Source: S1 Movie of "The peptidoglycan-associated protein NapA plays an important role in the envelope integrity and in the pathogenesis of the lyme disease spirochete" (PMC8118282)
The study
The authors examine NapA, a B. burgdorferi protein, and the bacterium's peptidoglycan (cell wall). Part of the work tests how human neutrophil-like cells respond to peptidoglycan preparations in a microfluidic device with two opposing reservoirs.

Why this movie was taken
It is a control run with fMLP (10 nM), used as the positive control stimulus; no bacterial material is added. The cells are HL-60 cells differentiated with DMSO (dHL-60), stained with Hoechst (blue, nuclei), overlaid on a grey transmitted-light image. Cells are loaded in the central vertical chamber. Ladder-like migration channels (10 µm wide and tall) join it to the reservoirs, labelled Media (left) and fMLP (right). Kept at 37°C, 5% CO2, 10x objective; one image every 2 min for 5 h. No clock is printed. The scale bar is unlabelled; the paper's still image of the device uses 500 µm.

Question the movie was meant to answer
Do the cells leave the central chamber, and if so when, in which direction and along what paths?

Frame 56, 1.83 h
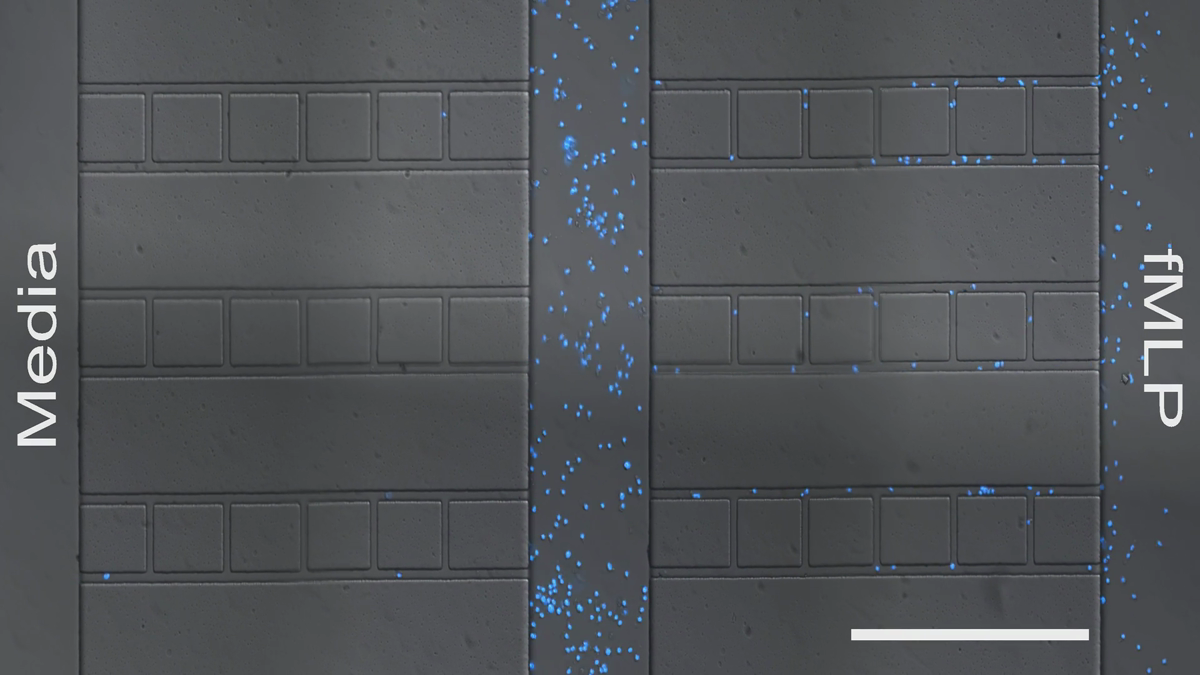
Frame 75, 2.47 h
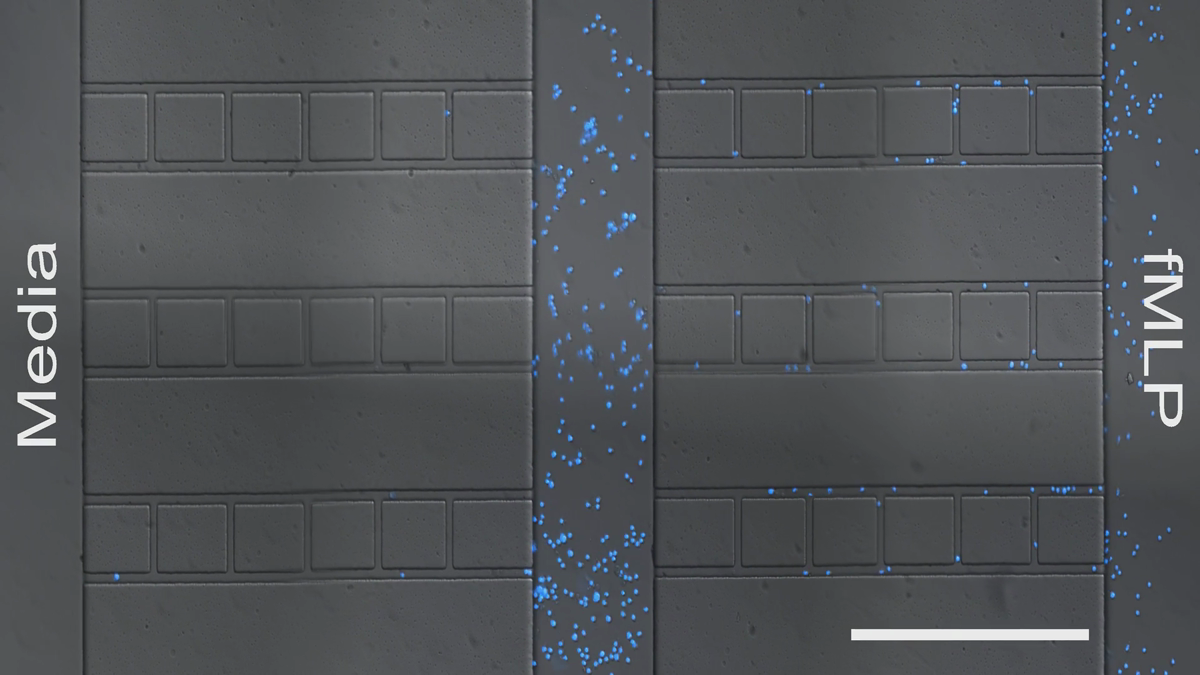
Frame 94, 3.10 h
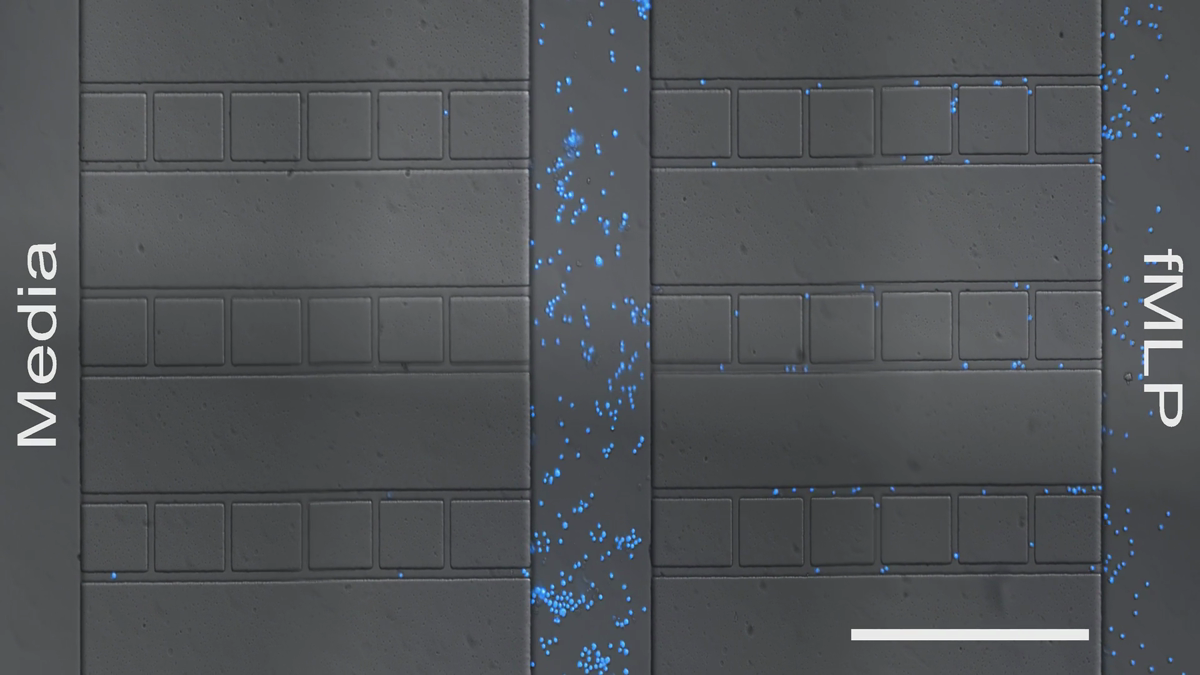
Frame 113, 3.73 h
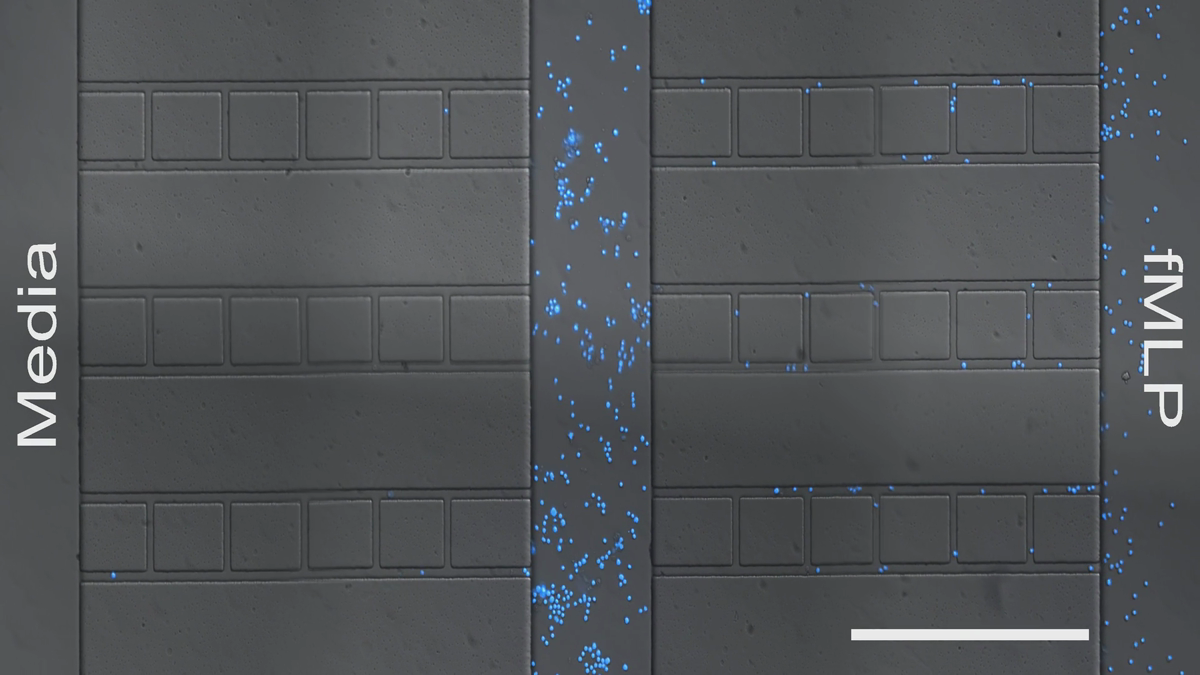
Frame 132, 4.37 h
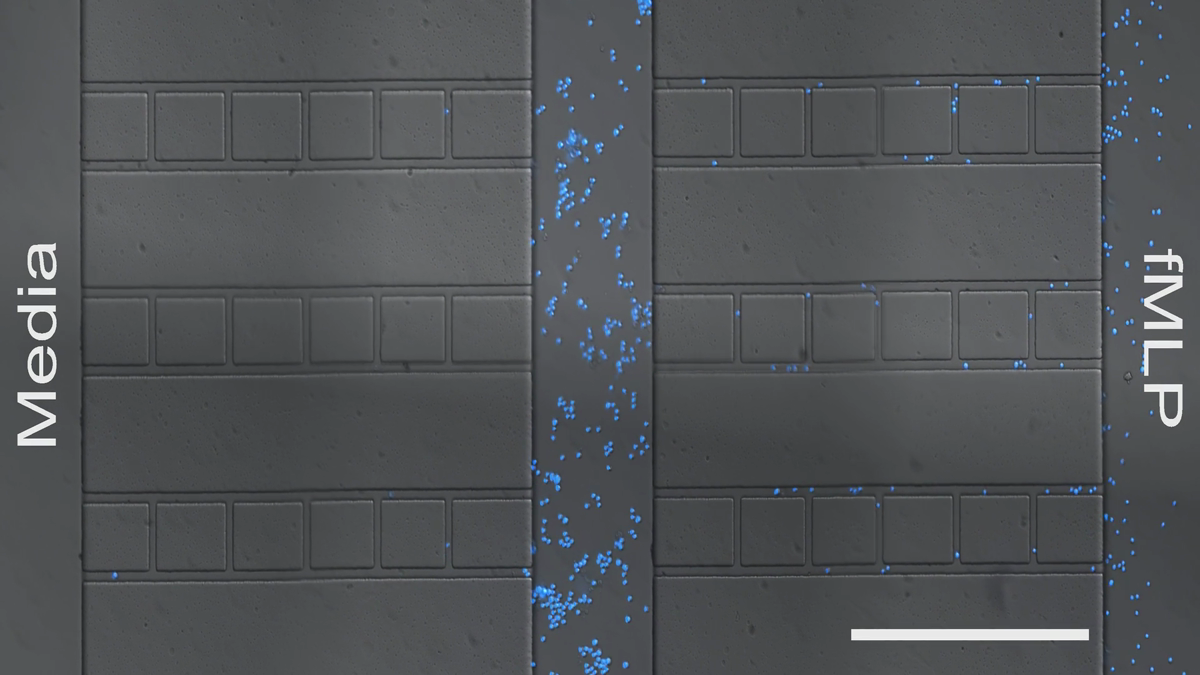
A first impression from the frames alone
A single oversized Hoechst body glides straight along the chamber at about 20 µm/min while almost every other cell is arrested. In the close-ups an unusually large, bright nucleus or nuclear cluster appears at 2.83, 3.00, 3.10, 3.13, 3.27 and 3.40 h. Each time it is further along the same nearly straight line, and its spacing fits a constant speed of roughly 20-22 µm/min (500 µm bar). Typical chamber cells move only about 1-2 µm/min then. The notes do not mention it. Inference: it may be a suspended large or polyploid HL-60, or a small aggregate, carried by slow flow. It would then trace drift along the chamber that the slow, wall-contacting cells underreport. Alternatively it is a rare large cell that keeps early-phase motility after the others stop. The first reading changes how late chamber regrouping should be interpreted; the second points to a cell exempt from the arrest.

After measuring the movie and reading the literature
Large cell probably drifts with slow flow
One cell with an unusually large nucleus really does glide about 1.3 mm along the loading chamber, but many ordinary cells and bits of nucleus-free debris move the same way, so it is most likely carried by slow leftover flow and not crawling, although no tracer was measured beside it at the same moment.

The question was whether one large cell stays mobile in the loading chamber after its neighbours have stopped. The missing test comes first: no passive tracer was measured beside the body while it moved, and there is no bead control. What follows rests on debris and cells elsewhere in the chamber and at other times.

The object is real, and there is one. It can be followed in every frame from 72 to 105, from bottom to top of the view, 1.34 mm. In frames 86-103 it moves at 21.9 µm/min on a nearly straight line. Its Hoechst footprint is about 19 µm against a median of 10 µm, near the 95th percentile of spots, and it looks round in transmitted light. Earlier it is slower, about 15 µm/min, and pauses once; steps that end in contact average 16.5 µm/min (7 steps) against 21.4 (26 steps), an untested post hoc difference.

The contrast that made it striking does not hold. Only 48% of nuclei are static from frame to frame over frames 88-104, and a second population moves up the chamber at about 13 µm/min. Strict runs of at least ten frames number 22 up and none down; a looser linker gives 398 and 115. The body is fast for this group: only 6 of 85 overlapping tracks exceed 20 µm/min.

Nucleus-free debris favours passive transport. Eleven of eleven debris runs go up. Of the five longer ones, one matches the body at 20.9 µm/min, one reaches 16.3 and three are at 11-12 (two checked by eye). The motion is perpendicular to the fMLP axis, and sustained drift in the LTB4 movie runs the other way. The other three movies are less clear: the media-only movie drifts upward early and then shifts slightly downward, and S3 and S5 show mainly small shifts. Strong steady drift is therefore seen in this movie and one of four others, not in all.

The best reading is a weakly attached large cell or tight cluster carried by slow flow, about 90% likely. Its high speed is unexplained: nuclear size and speed are uncorrelated, and weaker sticking or greater height is inference, as is the cause of the flow. Its identity, polyploid, undifferentiated or aggregate, cannot be told from these pixels.

Neither drift nor body is described in the parts of the paper read, nor in Fig 6, S3 Fig, S4 Fig or S5 Table. The nearest opened work is near-wall sphere transport (PMC4968475) and the chip's original paper (PMC6422936). The lesson is modest: in this movie, axial movement inside the loading chamber should not be read as migration without correcting for drift. Whether chamber cells entered the published velocities is not stated.

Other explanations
1. A rare large cell that crawls while many others have stopped: about 5%. For: faster than most drifters; no simultaneous tracer. Against: anucleate debris and ordinary nuclei move the same way, one debris piece at the same speed, and no polarized shape is visible at this resolution.
2. Different objects or overlapping nuclei taken for one: about 3%. Against: continuous frame-by-frame track with a footprint of 58-86 px when not merged. The track was hand-seeded because the automatic one jumped.
3. Stage or registration drift: under 1%. Against: y shifts within about 1 px over frames 78-110, and static cells stay put beside it.
4. Collective active movement of the drifting cells along the chamber: about 1-2%. Against: debris without nuclei moves too, although an anucleate cell fragment that crawls is not strictly excluded.
Composition (independent of motion): polyploid or undifferentiated HL-60, a cell that has engulfed others, or a doublet or aggregate. Cannot be separated at about 2.1 µm per pixel; display-scaled video cannot give ploidy.

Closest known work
Nearest opened: PMC4968475 (keyword passages), transport of spheres near a wall in a microchannel. Same kind of physics; differs in using beads in imposed, far faster flow (a 12 µm sphere at 7.07 µm/s in data it cites). PMC6422936 (keyword passages), the original paper of this chip: same central channel and loading; the passages returned do not discuss axial drift in it. PMC8118282 (source, opened): same movie, not reported in the parts read.
Not opened, abstracts only: PMC6722731 (gravity-driven passive chemotaxis device), PMC12656555 (flow-aware tracking in capillary-driven chips), PMC10531202 (tetraploid cancer cells are more motile).
What is left as new: only the record that this movie's loading chamber has drift; residual flow in an unpumped chip is an ordinary technical effect.

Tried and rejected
(a) Automatic linking of the body before frame 82 and beyond frame 97 jumped to other nuclei and debris; replaced by a hand-seeded track checked by eye. (b) Larger nuclei drift faster: rejected, no correlation in two movies. (c) Automatic counts in the other movies: S2 20 up, 158 down; S7 5 and 3; S3 151 and 154; S5 334 and 282. S3 and S5 are balanced or nearly so, so they do not support a strong one-way drift, and many links there may be false in crowded fields; displacement histograms and kymographs were used instead. (d) The loose linker in a check gives 115 tracks against the drift, so direction rests on the stricter a check counts. (e) Debris seen near the body at frames 98-99 was not tracked long enough to serve as a tracer.

